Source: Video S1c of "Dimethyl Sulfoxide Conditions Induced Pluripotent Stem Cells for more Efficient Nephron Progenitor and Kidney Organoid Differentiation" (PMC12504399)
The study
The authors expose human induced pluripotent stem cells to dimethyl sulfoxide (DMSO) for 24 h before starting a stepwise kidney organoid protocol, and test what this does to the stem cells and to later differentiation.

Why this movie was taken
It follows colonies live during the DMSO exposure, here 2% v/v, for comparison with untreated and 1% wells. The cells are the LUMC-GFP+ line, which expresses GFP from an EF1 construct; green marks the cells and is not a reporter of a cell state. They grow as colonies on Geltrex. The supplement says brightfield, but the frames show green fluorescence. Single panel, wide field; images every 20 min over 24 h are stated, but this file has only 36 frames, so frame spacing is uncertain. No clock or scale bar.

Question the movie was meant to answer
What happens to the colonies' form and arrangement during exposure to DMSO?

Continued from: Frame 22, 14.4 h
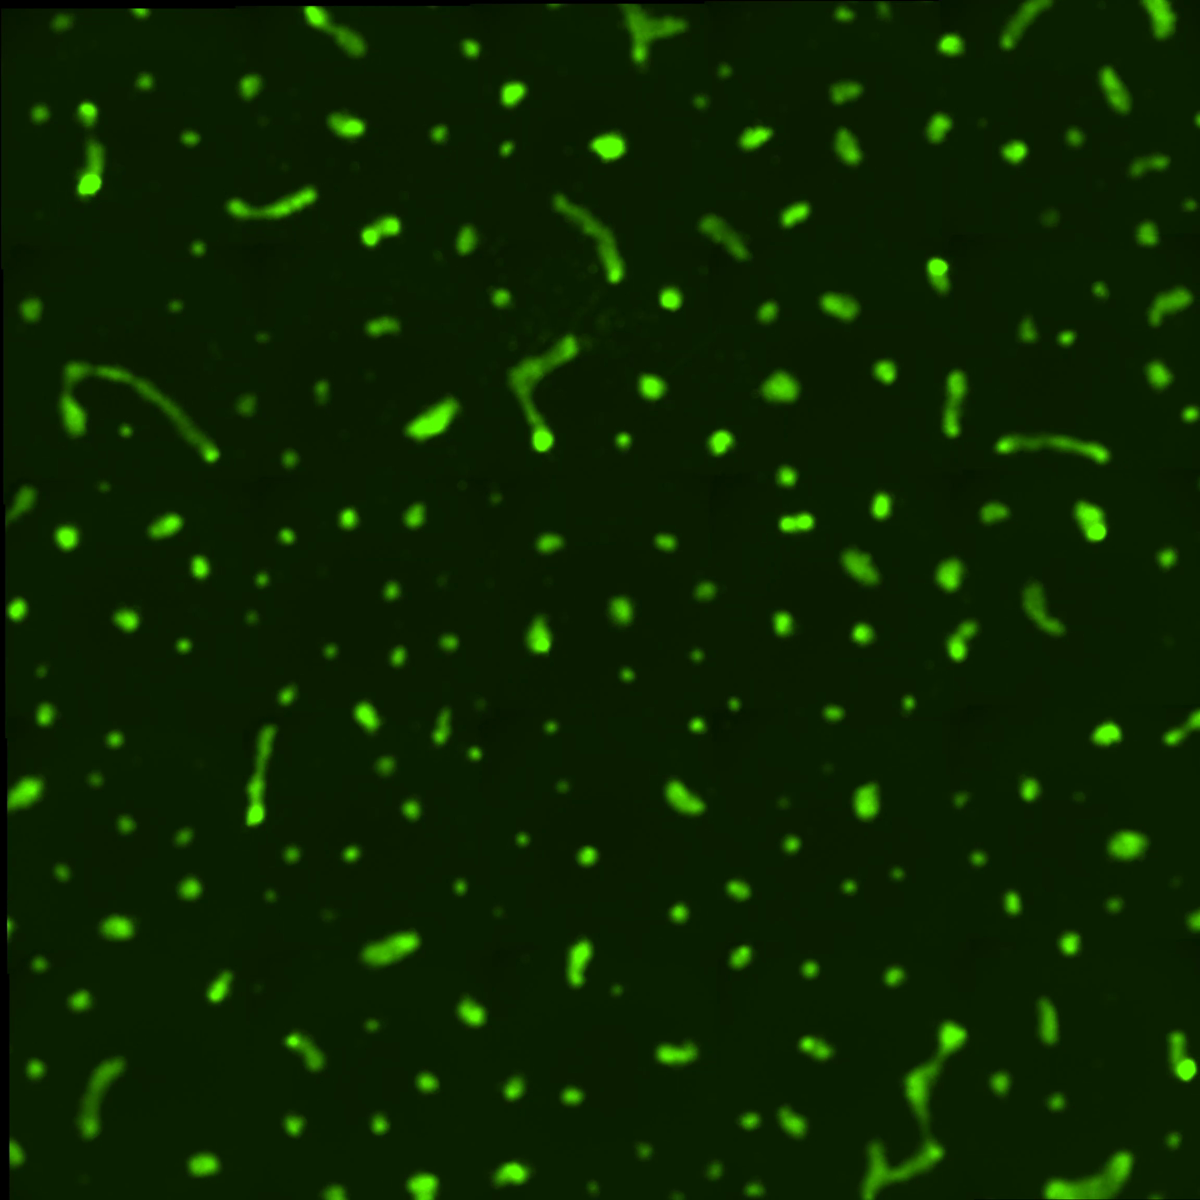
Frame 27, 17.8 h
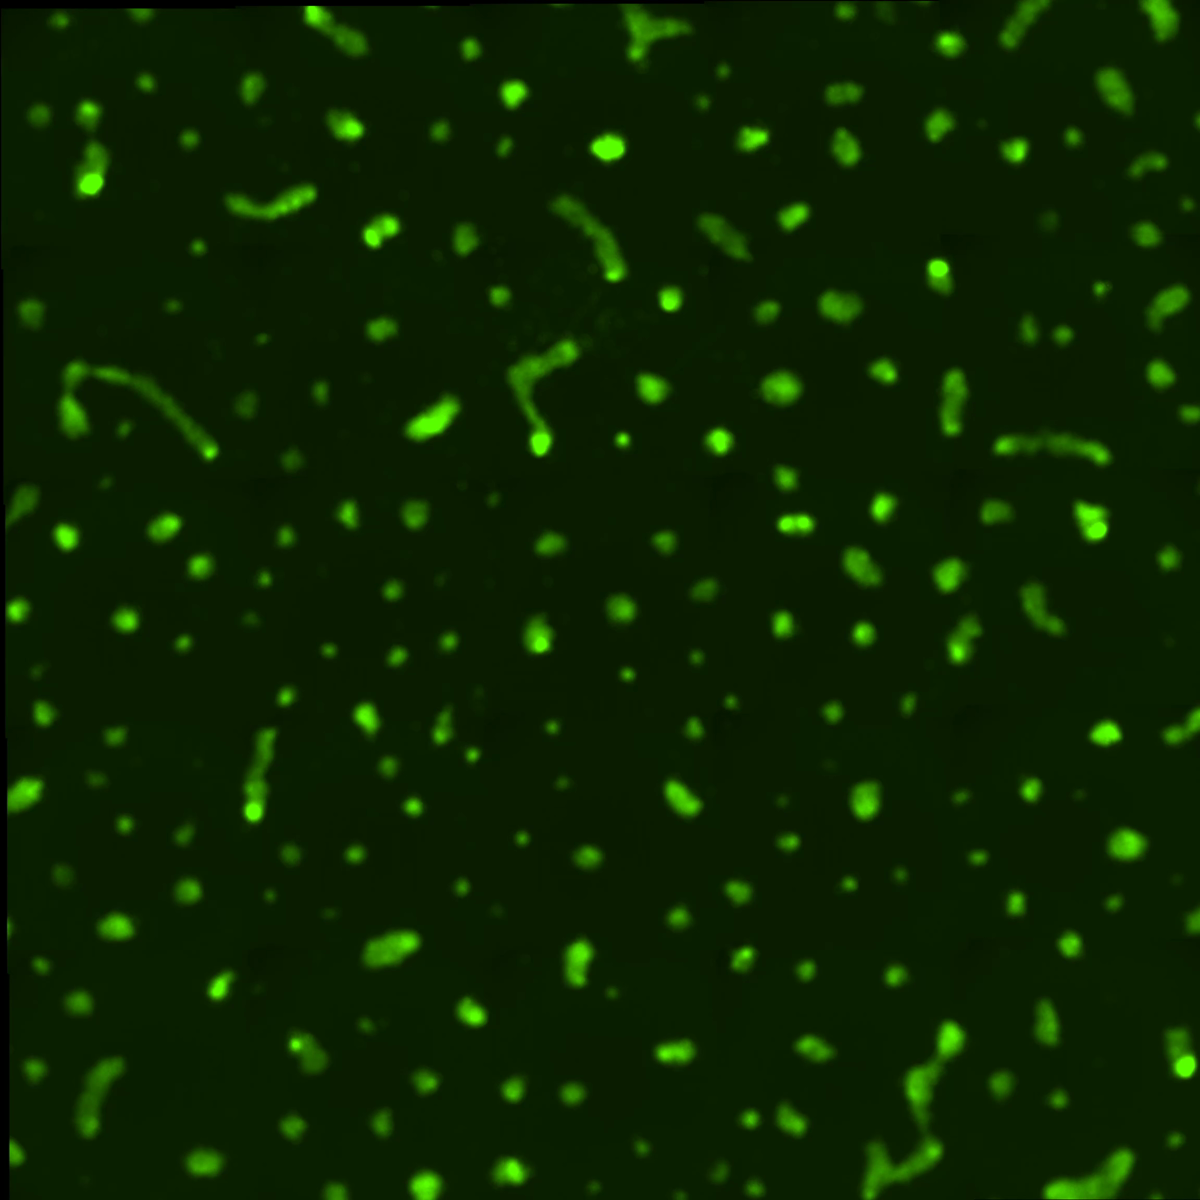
The colonies have shifted from contraction to slow spreading, which strengthens what was only a hint at 14.4 h. Short rods in the upper right and right-centre, the rod at upper left and many small islands grow broader and often dimmer, as expected if heaped cells settle back onto the matrix. The widening holds in the sharp focus at 16.5 h, so blur alone does not explain it. Recovering integrin adhesion or falling actomyosin tension could drive it; division may add area, but would not by itself dim the cells.

Several bright, round knobs at rod ends stay compact while the cells beside them broaden, so adhesion and tension probably differ within one colony. Cohesion still smooths some small clusters, but no link clearly breaks: the lower-right bridge, the faint upper-left neck and the long arch survive. Spreading is far slower than the early retraction, and the bare matrix remains largely unoccupied, so the fragmented arrangement persists.

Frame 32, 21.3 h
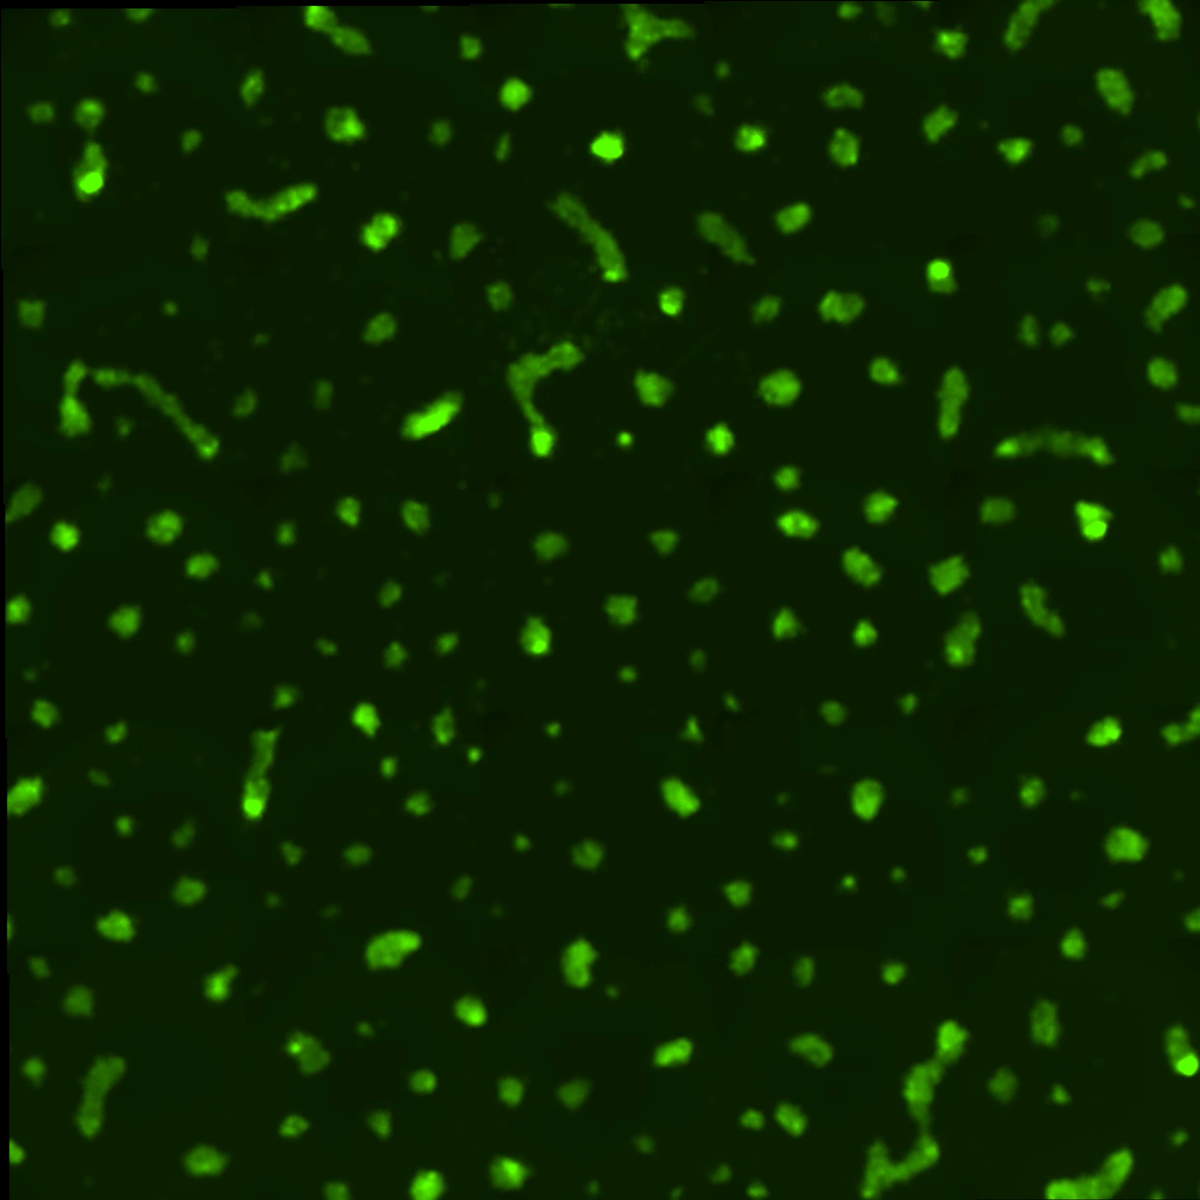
The colonies keep spreading slowly, and matrix adhesion now seems to be gaining on the tension that once rounded them. Bright, compact clusters join in: the small two-lobed colony right of centre broadens, dims and fills its waist, and a similar pair at upper left becomes one wider island. Heaped cells are probably settling side by side, with cohesion closing the notch between lobes.

Several margins change from smooth to angular, with small corners reaching onto bare matrix, as expected if edge cells form protrusions and gain new anchorage. Sharper focus late in the interval exaggerates the corners and graininess, but the broadening begins before it. Some rod-end knobs remain bright and round, so recovery is still uneven.

No bridge clearly breaks and no separated fragments rejoin; the lower-right link and long arch persist, and the faint upper-left neck thickens. Spreading therefore relaxes colony shape without undoing the fragmentation. It need not mean adaptation to DMSO: in the companion film taken as untreated, the footprint grows at a similar relative pace over these hours. What sets this well apart is that cells dim as they widen, as expected when they come down from a heap.

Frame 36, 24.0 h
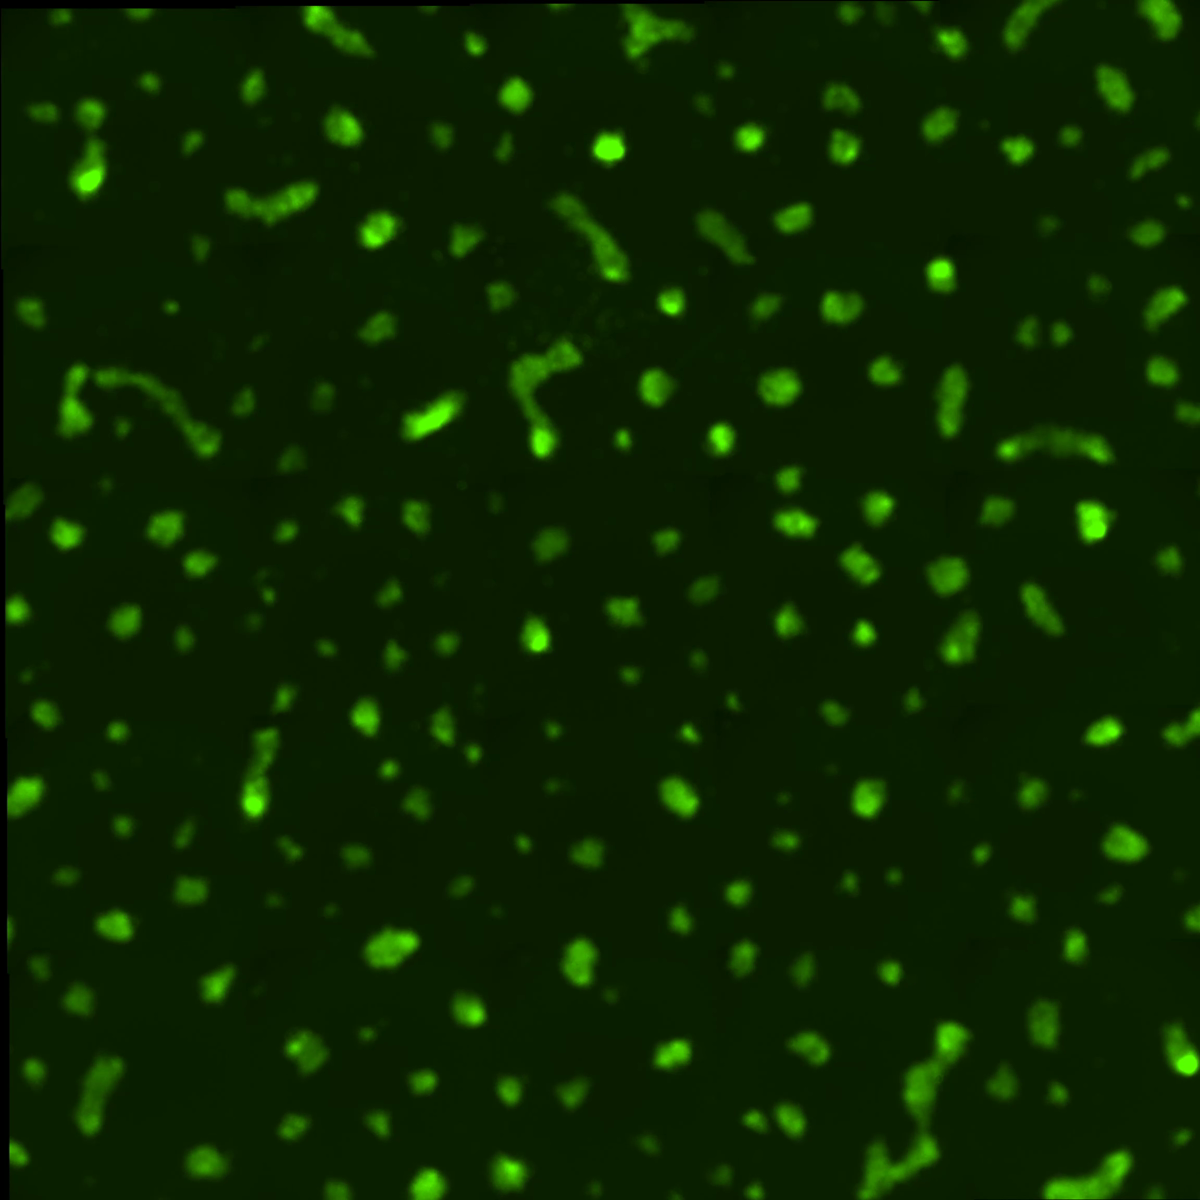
The colonies broaden only a little further, and the densest rod-end knobs barely yield. At upper left, in the short two-part colony at upper right and in the right-centre colony, the cells beside the bright knob widen so that its edge blends into them, while its core stays bright enough to saturate, so any settling inside it cannot be read. Other bright clusters dim modestly while keeping their total GFP, which fits settling rather than cell loss. One small cluster at left of centre stretches and its brighter part pulls away from a dim remainder, so cells can still part locally. The knob at the lower-right edge stays compact.

Most other colonies scarcely change, and softer focus from 23.3 h probably accounts for much of their smoother texture. The lower-right bridge, the upper-left neck and the long arch all survive, and no separated fragments rejoin. Over the whole exposure, fast contraction and rupture reshaped the colonies, and slow spreading has brought their combined footprint back only to about its starting size. In the companion films the presumed untreated colonies end about 50% larger and the presumed 1% colonies about 20% larger, a graded difference that favours a DMSO effect. One well per dose, assigned by file order, cannot prove it, and neither footprint nor GFP counts divisions.

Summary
These stem cells behave as a cohesive sheet whose form depends on three things: junctions holding cells together, actomyosin tension drawing them in, and adhesion to Geltrex resisting that pull. Times assume that 36 frames span 24 h.

At 0.0 h the colonies are irregular islands and branched, bridged networks. Their combined footprint falls about 14% by 1.4 h, 20% by 4 h and nearly 25% by 7.5 h, while GFP per area doubles. Total GFP is almost flat over the first 2 h, so cells are probably heaping up. From about 2.5 to 8 h, thin links break: the upper-centre colony loses a side lobe by 2.7 h and parts by 5.5 h, the L-shaped colony parts by 6.9 h and the lower-left rod by 8.2 h, while short dumbbells fold into clusters. Shapes are nearly balanced by 11.0 h.

From about 14 h many rods and clusters slowly broaden and often dim, so adhesion is probably regaining ground. By 24.0 h some margins are angular, several two-lobed colonies have filled in, and the combined footprint is back near its starting size. The long arch stays joined to its left lobe, although that joint is thin.

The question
The colonies change from branched, jagged networks into compact, separate clusters and rods, then partly relax into broader islands. The 0.0 and 4.1 h frames show the contraction, 4.1 and 8.2 h much of the fragmentation, and 17.8 and 24.0 h the spreading. Neighbouring colonies stay largely in place, and most bare matrix remains unoccupied.

The companion films make DMSO a likely cause. Colonies in the presumed untreated well dip about 5%, do not brighten, then grow by about half and often join neighbours. The presumed 1% well dips about 13%, brightens moderately and ends about 20% larger. The response is graded, but it rests on one well per dose, assigned by file order. Total GFP rises in all three wells (by roughly 40% here, a lower bound because the brightest knobs saturate), so the movie does not show that growth stopped. Constitutive GFP reveals neither pluripotency nor cell-cycle state, and wide-field images cannot give cell number.

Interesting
1. Contraction is fastest in the first hour or two and tails off by 7.5 h, whereas spreading takes many hours. This could reflect a transient contractile pulse followed by rebuilt adhesion. I am confident of the sequence but not of its cause. Replicate wells, DMSO washout, ROCK or myosin inhibition, and traction force microscopy with paxillin imaging would test it.

2. Some rods keep one bright, round knob for many hours while neighbouring cells flatten, as in the lower-left rod. The knob may be a weakly anchored, multilayered mass; dying or unusually bright cells are alternatives. I am fairly confident of the persistence, less so of the structure, since the signal saturates there. Confocal height maps, a nuclear label, viability dye and E-cadherin staining would distinguish these.

3. The slender lower-right bridge and a fainter neck at upper left survive and thicken by 24.0 h, while other links break. Local anchorage or cell supply may decide a link's fate. I am moderately sure, as these are two examples. Laser cutting would measure bridge tension, and micropatterned adhesive strips would test anchorage.

